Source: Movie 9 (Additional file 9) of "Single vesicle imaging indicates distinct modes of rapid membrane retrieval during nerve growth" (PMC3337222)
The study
The authors culture spinal neurons from stage 22 Xenopus laevis embryos and film the growth cone, the motile tip of the extending axon. They label its surface briefly with membrane dyes to follow membrane uptake by confocal microscopy, and use label-free films to look at shape changes.

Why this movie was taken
It is a label-free companion to the dye experiments, showing the sheet-like (lamellipodia) and finger-like (filopodia) extensions of one growth cone. No drug treatment is mentioned. It is a single-panel differential interference contrast (DIC) movie with a 100x oil objective; grey levels show relief-like optical contrast, not a fluorescent marker. By the methods, cultures were on uncoated glass at room temperature, 12 to 20 h after plating, unless stated otherwise. The clock (minutes:seconds) runs from 00:00 to 04:06, about 2 s per frame. Scale bar 5 µm. Black arrows and white arrowheads were added by the authors to mark places of interest.

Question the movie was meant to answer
How do the extensions of a growth cone behave over a few minutes, and what, if anything, happens where neighbouring ones meet?

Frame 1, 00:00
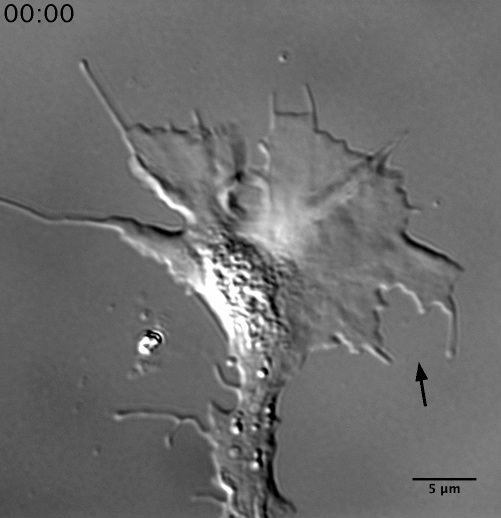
This is the growth cone of an embryonic frog spinal neuron, the motile end that steers and extends the axon. The axon shaft delivers organelles and membrane into a thick central domain, seen here as densely packed granules. Beyond it the cell flattens into a nearly organelle-free lamellipodium, about 25 µm across. From other work, branched actin networks push such sheets outward and bundled actin stiffens filopodia, while retrograde actin flow pulls material back; the balance decides whether an edge advances or withdraws.

The growth cone is well spread, with its veil fanned out mainly ahead and to one side of the axon. Filopodia project from the margin, two of them joined near the front by a strip of veil, and a very long one leaves the opposite side. Ridges and a rounded, raised-looking fold near the central domain are probably ruffles or thickened membrane. The axon shaft also bears side filopodia, one of them branched.

At the authors' arrow, the lamellipodium forms a scalloped bay about 5 µm wide, flanked by two projections whose tips are still apart, leaving it open to the medium. The film can test whether such neighbours merely pass, adhere or fuse, and what becomes of the space between them. One frame cannot show which edges are advancing.

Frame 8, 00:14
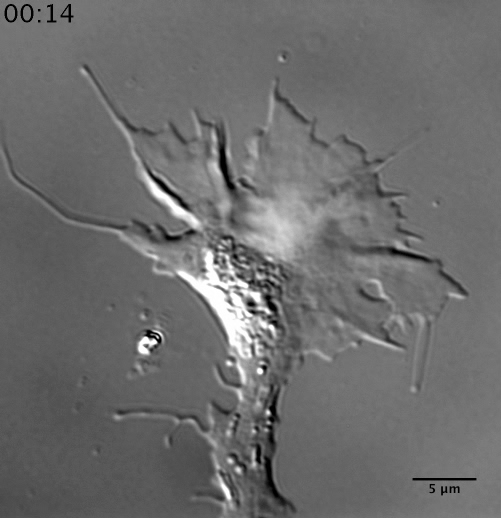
The growth cone is closing the arrowed bay from its sides, so part of the outside space is being narrowed into a pocket within the veil. The lower margin spreads into the bay while the far flank moves in. The long filopodium on that flank sweeps about 3 µm toward the axon and lengthens. By 00:14 a rounded pocket about 1.5 µm wide remains, bordered by irregular, probably overlapping edges. Actin assembly is probably driving the veil, but DIC does not show whether the membranes have fused or whether a narrow channel still links the pocket to the medium.

Elsewhere, advance and withdrawal occur side by side. At the front, one of the two joined filopodia leans against the other. Their tips meet by about 00:10 and the gap between them is gone by 00:12, leaving continuous-looking veil, so a small meeting of neighbours happens here too. The rounded fold beside the central domain collapses to a small remnant and the diagonal ridge fades, supporting the idea that these were transient ruffles. Whether the fold trapped any fluid cannot be seen.

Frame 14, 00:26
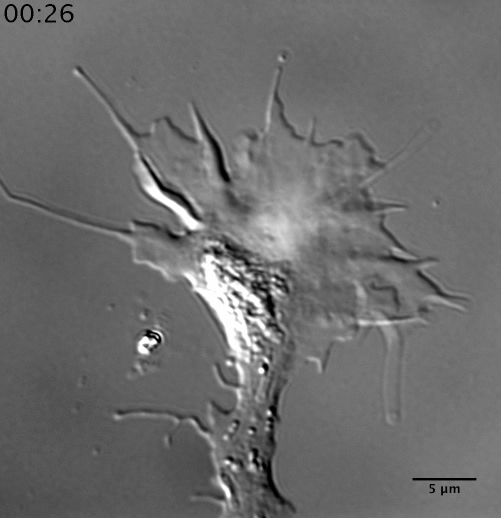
The growth cone now slides one veil past the other and seals the bay. From about 00:18 the far flank's edge passes the opposing edge, so by 00:26 the two outlines have crossed and lie roughly 2.5 µm apart. The angular line left inside the veil is therefore the free edge of an overlapping sheet; the pocket itself has shrunk away. At the mouth, the filopodium on the lower margin swings outward as a crossbar and meets the far flank. The long filopodium sweeps another 2 µm toward the axon, lengthens to about 8 µm and crosses it, but it is out of focus and so lifted off the glass. The meeting is thus first an overlap; DIC shows neither which sheet lies on top nor whether the membranes have adhered or fused.

At the front, two neighbouring projections come together: the thick ridge tilts sideways until it is continuous with the adjacent filopodium, probably by lateral joining of their actin bundles. The fold remnant drifts toward the central domain and fades, as retrograde flow would predict.

Elsewhere, the veil withdraws between filopodia along the far margin, leaving their stiffer shafts exposed, yet it spreads along the base of the very long filopodium on the opposite side. Protrusion is therefore controlled locally.

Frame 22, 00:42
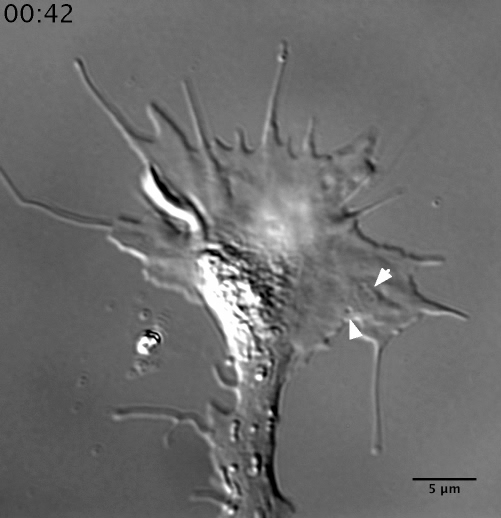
The growth cone turns the overlap into continuous-looking veil. The free edge of the overlapping sheet persists to 00:28 but is largely lost by 00:32. By 00:42 a short row of tiny rings lies near the former overlap, where the authors place their arrow. The crossbar is absorbed into a new margin, which spreads along the base of the long filopodium as that filopodium settles back into focus and lengthens about 2 µm. This favours joining over mere passing, though tightly overlapped sheets could look similar.

At the arrowhead, where the crossbar met the lower margin, a dot roughly 0.5 µm wide becomes distinct by 00:32 and drifts about 1 µm inward by 00:42. It may be fluid trapped as the edges sealed, a small endocytic vesicle carried by retrograde flow; in macrophages, most macropinosomes form where ruffles collide with neighbouring membrane (PMC8355319). A small membrane fold or a particle on the surface remains possible, and DIC cannot show uptake.

On the far margin, a filopodium whose tip had lifted returns to focus as one tapered projection and absorbs a short neighbour at its base, while nearby veil withdraws. The front veil also becomes scalloped as its filopodia extend; the thick ridge thins into a longer filopodium.

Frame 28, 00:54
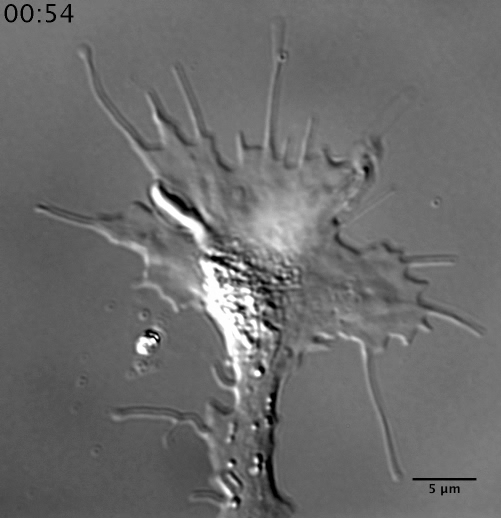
The growth cone keeps the bay sealed and carries material from the join inward. The margin over the former mouth advances about 1 µm between short new points, and the neighbouring long filopodium lengthens by roughly 2 µm while its tip swings away from the axon. No gap reopens, strengthening the case for joining. The dot and the row of tiny rings both move about 1.2 µm toward the central domain in these 12 s, near 6 µm/min, as retrograde flow would carry them. Their rounded forms persist as they travel, which favours small vesicles over a relaxing crease, although a lasting fold or a surface particle would ride the same flow.

At the front, filopodia extend while the veil between them withdraws by up to about 1.5 µm. The central filopodium's tip grows well past a small bead that stays fixed on the glass outside the cell, fitting actin assembly at the tip. Beside it, veil gathers into a beaded marginal ridge, probably a ruffle.

On the opposite side, the very long filopodium retracts by at least 3 µm, so its tip enters view, and the adjoining veil pulls back.

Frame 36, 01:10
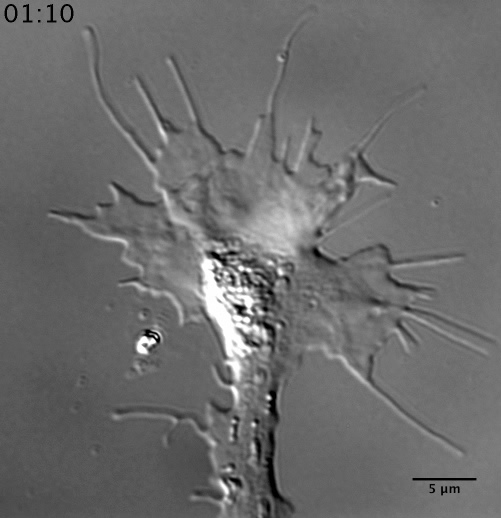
The growth cone keeps the former bay closed while redistributing its protrusions. Its long flanking filopodium swings about 5 µm away from the axon, yet the adjoining margin stays continuous, so the join survives movement of the structure that helped make it. This strengthens the case for stable joining, though not membrane fusion specifically. The dot from the join travels another 1.7 µm inward with its shape unchanged, close behind the row of rings, and nears the central domain by 01:10. On the far margin, the tapered projection blurs into two parallel edges from 01:06; it is one filopodium lifting off the glass, since both edges draw apart evenly and no second shaft appears.

The thick ridge beside the central domain flattens progressively to a thin line in line with a front filopodium, probably a relaxing ruffle along the filopodium's actin root. At the front, a short filopodium leans toward the central one and veil fills between them, advancing about 2.5 µm. The opposite lobe also spreads.

Meanwhile, the far-side veil withdraws between filopodia, and the cleft separating it from the front veil deepens by nearly 2 µm. Local actin assembly probably lags behind retrograde flow there.

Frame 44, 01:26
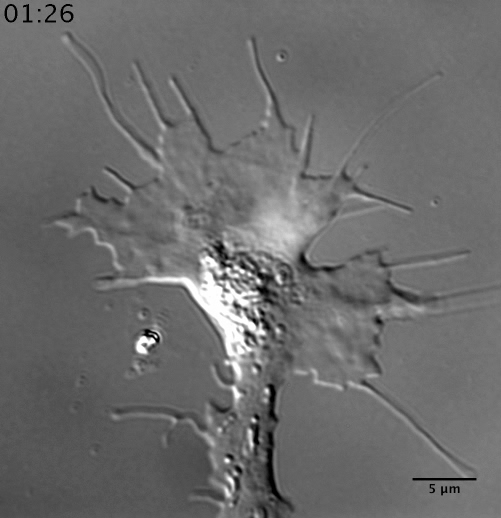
The growth cone brings material from the first closure to its central domain. By 01:18 the dot and the rings have gathered into a small cluster at that domain's edge, over 4 µm from where the dot appeared 46 s earlier, and by 01:26 they blend with its granules. Small endocytic vesicles riding retrograde flow would behave this way, but DIC cannot show that they hold medium. Beside the long filopodium, the veil advances about 2 µm toward the axon and fills the scalloped outer margin, engulfing the bases of short filopodia, and the join stays closed. The lifted filopodium on the far margin swings against a short neighbour, and their bases form a thick fold by 01:20.

On the opposite lobe, the rear edge thickens, then its trailing point lets go between 01:20 and 01:24. The taut, concave margin left against the central domain suggests adhesion release under actomyosin tension. The ridge between this lobe and the front veil also flattens away.

At the front, the central filopodium swings off the fixed bead and shortens while veil fills its base.

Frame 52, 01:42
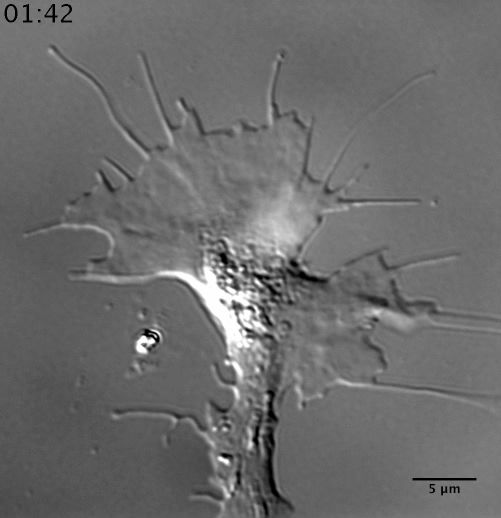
The growth cone rebuilds a margin on each flank while the former bay stays shut. The long filopodium sweeps about 6 µm farther from the axon, yet the neighbouring margin remains continuous and puts out a new point about 2 µm rearward, so the join again withstands shearing. Past that filopodium, the outer veil withdraws into a notch. The lifted filopodium there comes back into focus by 01:34, and at its base, where a short neighbour has joined it, a thick ridge holds a few granules by 01:40, probably folded membrane; trapped fluid is only a possibility.

Across the cleft, a thin process converges on its neighbour by 01:32 and the gap between them disappears, probably by zippering.

On the opposite lobe, veil lengthens along two projections, leaving an open, smooth bay nearly 3 µm wide.

At the front, veil fills between filopodia, even to the tip of one, while another retracts. The central filopodium swings back to touch the fixed bead on the glass.

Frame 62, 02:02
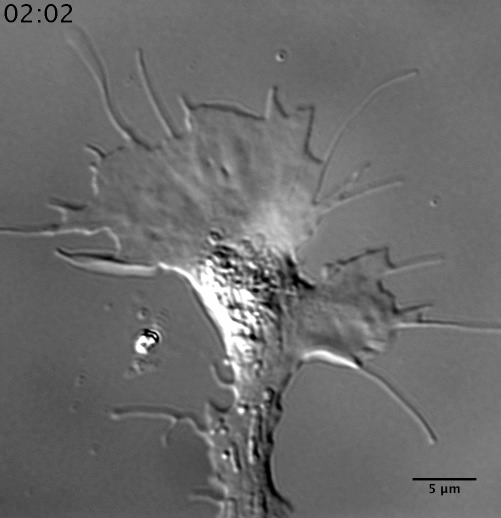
The growth cone pulls in the flank that held the former bay, probably as rear adhesions release under actomyosin tension. From about 01:50 the edge recoils some 3 µm into a thickened arch, its last trailing point is gone by 01:58, and the margin is smooth and taut by 02:02. The long filopodium shortens and swings back toward the axon. No gap reopens, but much of the veil around the join has withdrawn, so later frames will test it less well. The ridge at the base of the far-margin filopodium flattens without leaving a clear vesicle, fitting a ruffle; one long shaft and a short point remain there.

On the opposite lobe, the lower projection becomes a thick, probably folded flap and swings toward its neighbour. The smooth bay's mouth narrows to roughly half but stays open, offering a second test of joining.

At the front, veil advances about 2 µm between filopodia while the central filopodium retracts from the outside bead. Veil beside the cleft withdraws, exposing filopodial roots. The outermost filopodium's distal half leaves focus from about 01:54, so it has probably lifted off the glass.

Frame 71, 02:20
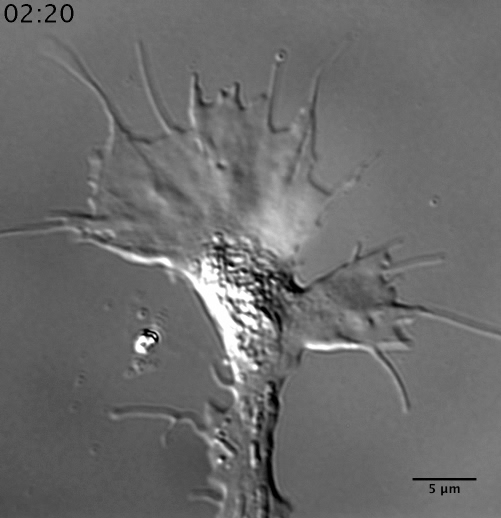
The growth cone closes its second bay, giving another case in which neighbouring extensions meet and the space between them disappears. On the lobe opposite the first bay, the folded flap leaves focus from 02:06, so its free end has lifted off the glass, then shortens and swings up against the adjacent filopodium. Its edge first crosses the sheet at the root of the bay, so this closure too probably begins as overlap. The smooth gap narrows progressively and is gone by 02:20, with the lobe's rear margin now continuous to the filopodium's base. A granular line of tiny rings or beads, about 2.5 µm long, lies along the closure. It may be fluid trapped as the edges met, or a crumpled membrane seam; DIC cannot tell which.

A similar meeting occurs near the cleft: the curved filopodium sweeps about 5 µm toward the front veil, and the gap between them shrinks to a faint line within the sheet, suggesting overlap or joining.

On the lobe that held the first bay, the taut arch straightens, probably as tension redistributes, and its long filopodium retracts about 3 µm. At the front, the central filopodium regrows to the outside bead while the veil margin becomes spiky.

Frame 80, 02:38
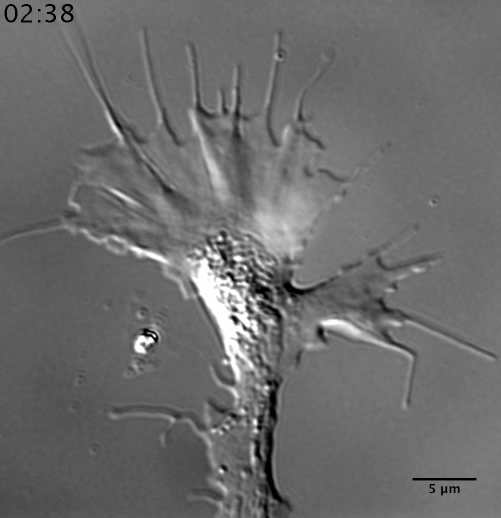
The growth cone keeps its second bay shut and spreads beyond it. On that lobe, the outer veil advances about 1.5 µm and absorbs the short filopodium beside the long one, with no gap reopening. The granular line on the closure condenses by 02:28 into one compact spot at the filopodium's base, which stays at the margin and is lost by 02:34. Nothing is seen moving inward from it, so a collapsing seam fits at least as well as trapped fluid. New scalloped veil then emerges from beneath the rear edge; its outline, about 1 µm wide at first, looks like a ring by 02:38 but opens outward with the margin. A curved ridge by 02:32 suggests overlapping or folded veil.

The lobe that held the first bay contracts. From 02:26 its rear edge arches and thickens into a curled ridge, probably losing adhesion under actomyosin tension, so the old join can hardly be tested now. Its rear filopodium bends sharply while the tip barely moves, as if anchored there and displaced nearer its base. The long filopodium shortens into view, and veil between its neighbours withdraws.

At the front, several filopodia lengthen, the central one by about 2 µm past the outside bead, while intervening veil retreats and a ridge thickens along a filopodial root.

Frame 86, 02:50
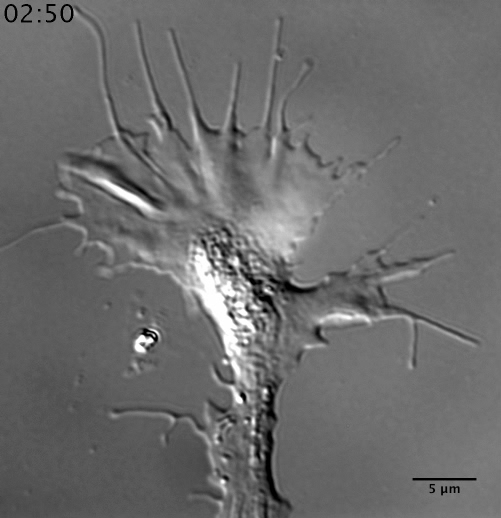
The growth cone spreads backward over its second closed bay. The rear margin there advances about 2 µm as a thin, scalloped veil and no gap reopens, so this join holds as well. The ring-like outline opens and becomes part of this margin, so it was the edge of emerging veil and not a vesicle. Small thickened lobules at the new edge are out of focus by 02:48, probably curling up from the glass. Farther forward on this lobe, the curved ridge grows into a prominent fold about 8 µm long, probably a ruffle. Just ahead, the outermost filopodium, whose lifted distal half had looked doubled, drops back into focus as a single curved shaft by 02:42.

On the opposite lobe, the bent rear filopodium's tip stays nearly still until about 02:44, then shifts some 3 µm forward, as if its anchorage yielded to contractile tension. Its base is drawn against the neighbouring long filopodium and the wedge between them disappears, so the two now look like one branched process.

At the front, the central veil retreats about 1.5 µm, while two wavy edge segments near the cleft link into one zigzag margin.

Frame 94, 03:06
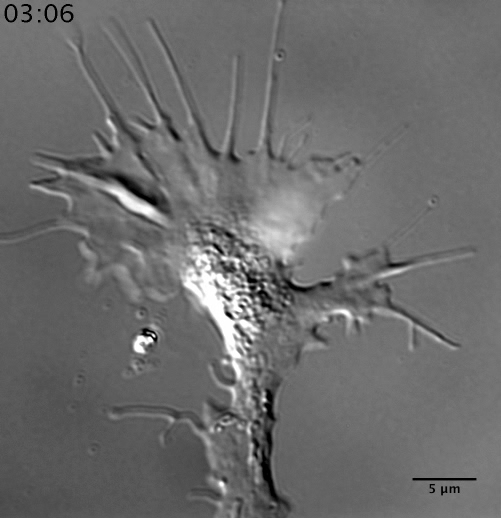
The growth cone is shifting its spreading toward the rear of the lobe that closed the second bay. The veil advances about another 2 µm over the former opening, stretching into a nearly straight edge by 03:00 and then bulging into a rounded lobe beside the central domain. No gap reopens, so the join persists through continued remodelling. From 03:04 this edge widens and softens while debris on the glass stays sharp, so the advancing veil is probably lifting free as it spreads; a short new ridge fits ruffling, but no vesicle can be traced to the closure.

Farther forward on this lobe, a blunt margin sharpens into pointed projections extending roughly 2 µm. The large fold runs into one of them, so bundled actin may help support it.

At the front, veil retreats 1–2 µm, exposing filopodial bases. The bulb-tipped filopodium vanishes by 02:54, while the central one lengthens past the outside bead.

On the opposite lobe, one filopodium extends about 1.5 µm while the branched process shortens as a unit, supporting stable attachment. The rear ridge shrinks into a small curl. Along the axon, the side processes, including a hooked one, have kept their form since the start.

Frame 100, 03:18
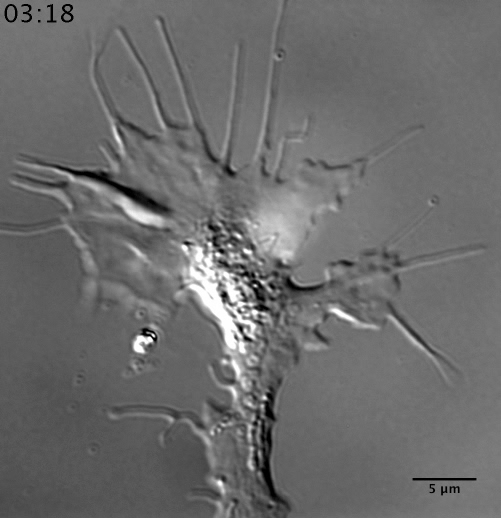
The growth cone lifts the rear veil of the lobe that closed the second bay. Its edge is broadly out of focus by 03:10 and spreads across debris on the glass that itself stays sharp, so the sheet is now above the glass and its wavy outline is blurred, not smoothed. The former opening stays closed, still without a traceable vesicle. The large fold extends outward as the adjoining projections lengthen about 1.5 µm.

Other extensions appear to meet. At the front, the outermost filopodium and its neighbour swing together by 03:16, bounding a large loop closed behind by veil but not filled. Their distal parts have been out of focus, so they may cross at different heights without touching. Two short processes beside the central filopodium link into a stepped one by 03:08.

On the opposite lobe, the rear branch of the branched process leans onto the main shaft and is no longer separate by 03:10, probably by zippering. What then looks like a fork near the tip is the single shaft lifting out of focus as it swings rearward. The small rear points there merge into a thick ridge, while the forward veil spreads.

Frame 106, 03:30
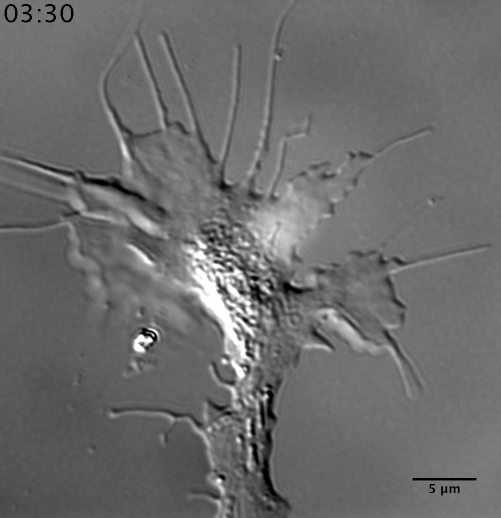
The growth cone is closing a third recess, this time at the root of the cleft between the front veil and the lobe that held the first bay. The smooth bay there, nearly 3 µm wide at 03:18, narrows steadily as the lobe's side wall sweeps toward the opposing margin. By 03:30 it is about 1.5 µm wide and still opens to the medium. Here two veil margins approach without a filopodium spanning the gap.

The same lobe spreads between its long filopodium and the rear filopodium, which is lifted off the glass and swings rearward, shortening by about 1.5 µm. Its rear ridge broadens into a fold.

At the front, the outermost filopodium grows past its neighbour's tip and out of view. Their loop stays unfilled, so an apparent contact alone does not bring in veil. Veil around the central filopodial bases withdraws about 1 µm.

On the second-bay lobe, the rear veil remains lifted and out of focus, while the large fold flattens as its projections lengthen, supporting a ruffle. The axonal hook is unchanged.

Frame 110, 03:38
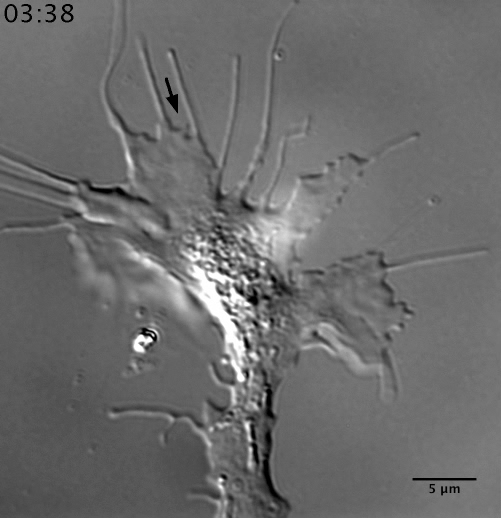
The growth cone completes the third closure at the cleft root. The last gap, about 1 µm wide at 03:32, is gone by 03:34 as the lobe's wall meets the opposing margin, leaving a faint double line that could be a seam or an overlap. The dark shading beside it fades by 03:38, and no vesicle can be traced into the granular central domain.

At the front, a short point rises from the veil between two filopodial bases, where the authors place their arrow from 03:34. It leans nearly 1 µm toward one of them, so by 03:38 only a sliver of outside space separates the two. The outermost filopodium meanwhile swings clear of its neighbour's tip, opening their large loop, so any contact there was reversible. Its neighbours shorten by up to about 1.5 µm.

On the second-bay lobe, the lifted rear veil begins to fold back: it stays blurred while a sharp ridge forms behind it beside the central domain, probably as contractile tension gathers the detached sheet.

On the opposite lobe, the lifted rear filopodium swings almost 2 µm toward the axon, the outer margin turns spiky, and a small rear point draws against the folded ridge, narrowing the wedge between them.

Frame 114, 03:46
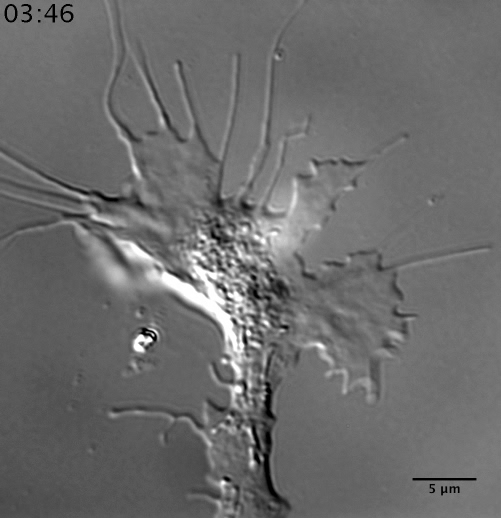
The growth cone peels back its second-bay lobe and rebuilds the opposite one. On the second-bay lobe, the out-of-focus rear veil draws in by several µm and piles into a thick ridge against the central domain by 03:44. This supports the earlier reading of detachment and folding, probably driven by actomyosin tension, and removes much of the sheet that could test that join.

On the lobe that held the first bay, the curled ridge opens into thin, scalloped veil and the wedge beside the rear point fills. Veil advances there by 1–2 µm, with no vesicle visible as the fold flattens.

At the authors' arrow, the short point merges with the adjacent filopodium by 03:40 and the sliver between them disappears, a very small contact that leaves nothing visible behind. The wider notch beside it deepens into a narrow V but stays open. Its other flanking filopodium lifts at the tip, so that its blurred edges look like two shafts; it overlaps the outermost filopodium in the image, closing their loop again in outline, but the two may lie at different heights.

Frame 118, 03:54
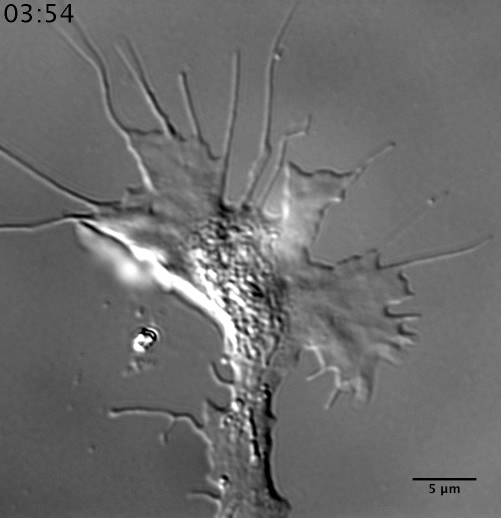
The growth cone bundles its side extensions and nearly shuts another recess. On the second-bay lobe, a lifted filopodium sinks toward the very long rear one, and by 03:52 a single rear shaft remains, probably through zippering of the two. The lifted rear veil stays compacted as a taut ridge with an out-of-focus mass beside it; folded membrane is likely, and trapped fluid cannot be excluded.

Beside the stepped filopodium, the front veil's corner advances about 1 µm and appears to touch its shaft by 03:54, bounding a slender recess. Veil has not yet filled it. The front notch instead flattens without enclosing anything, and the outermost filopodium swings nearly 3 µm from its neighbour, reopening their loop. Both tips remain out of focus, so the earlier meeting may have been a crossing above the glass.

On the first-bay lobe, the outer and rear margins split into points up to 2 µm long while intervening veil withdraws, again showing local control.

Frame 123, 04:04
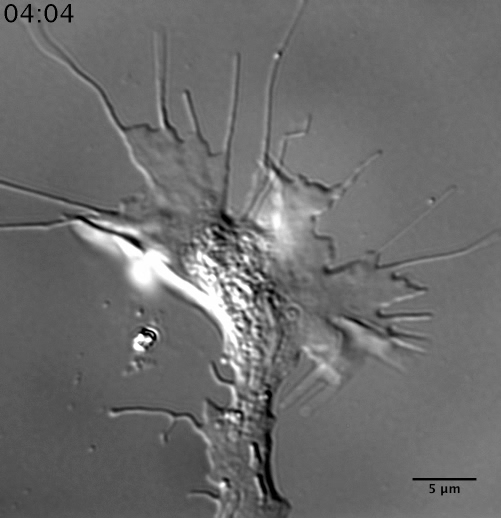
The growth cone lifts the rear of its first-bay lobe off the glass and folds it, much as the opposite lobe did earlier. From about 03:58 the rear veil leaves focus, its points swing some 3 µm toward the axon, and a sharp ridge forms across the lobe. Lost adhesion under actomyosin tension is likely. A ring roughly 1 µm wide becomes clear at the edge of the central domain by 04:04. It resembles a fluid-filled vesicle, but it cannot be traced to any closure; it emerges from the granules, so it could be an older organelle or a fold.

At the front, the veil's corner advances about 2 µm across the stepped filopodium to the central one. This strengthens the contact and closes the slender recess from outside, though veil has not clearly filled it. Veil also covers another 1.5 µm at the cleft root, so the third closure holds.

The outermost filopodium and its neighbours swing farther apart, so any contact there did not last. On the second-bay lobe, the forward filopodium, the one in line with the old fold, sweeps about 3 µm toward the very long rear shaft after 04:02.

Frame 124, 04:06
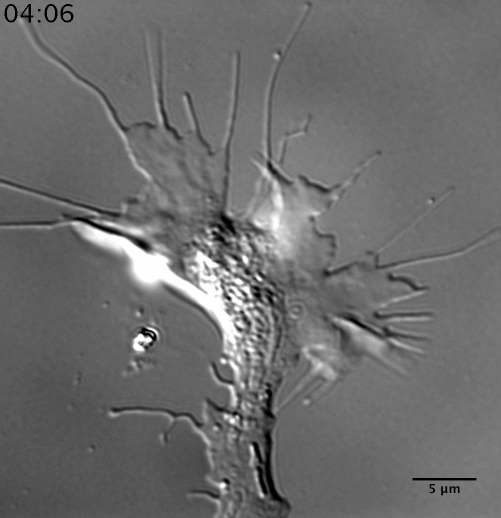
The growth cone changes only slightly in this last 2 s, and both rear edges keep folding inward. On the second-bay lobe, the out-of-focus mass draws roughly 0.5 µm into the taut ridge until the two merge, as expected if contractile tension is gathering detached veil. On the first-bay lobe, the lifted rear veil and its points shift a little under 1 µm toward the axon.

The front veil's corner still meets the central filopodium, and a short point now shows just past that shaft, so this contact holds. The ring beside the central domain persists nearly in place, which makes a passing ripple less likely but does not reveal its origin.

Over four minutes, this growth cone closed three recesses where extensions met, and none visibly reopened, while filopodia that met only near their tips separated. The first closure left a dot and a row of tiny rings that moved steadily into the central domain, as small endocytic vesicles would; the other two left nothing traceable. DIC cannot show that membrane or medium was taken up, so that still needs the dye experiments.

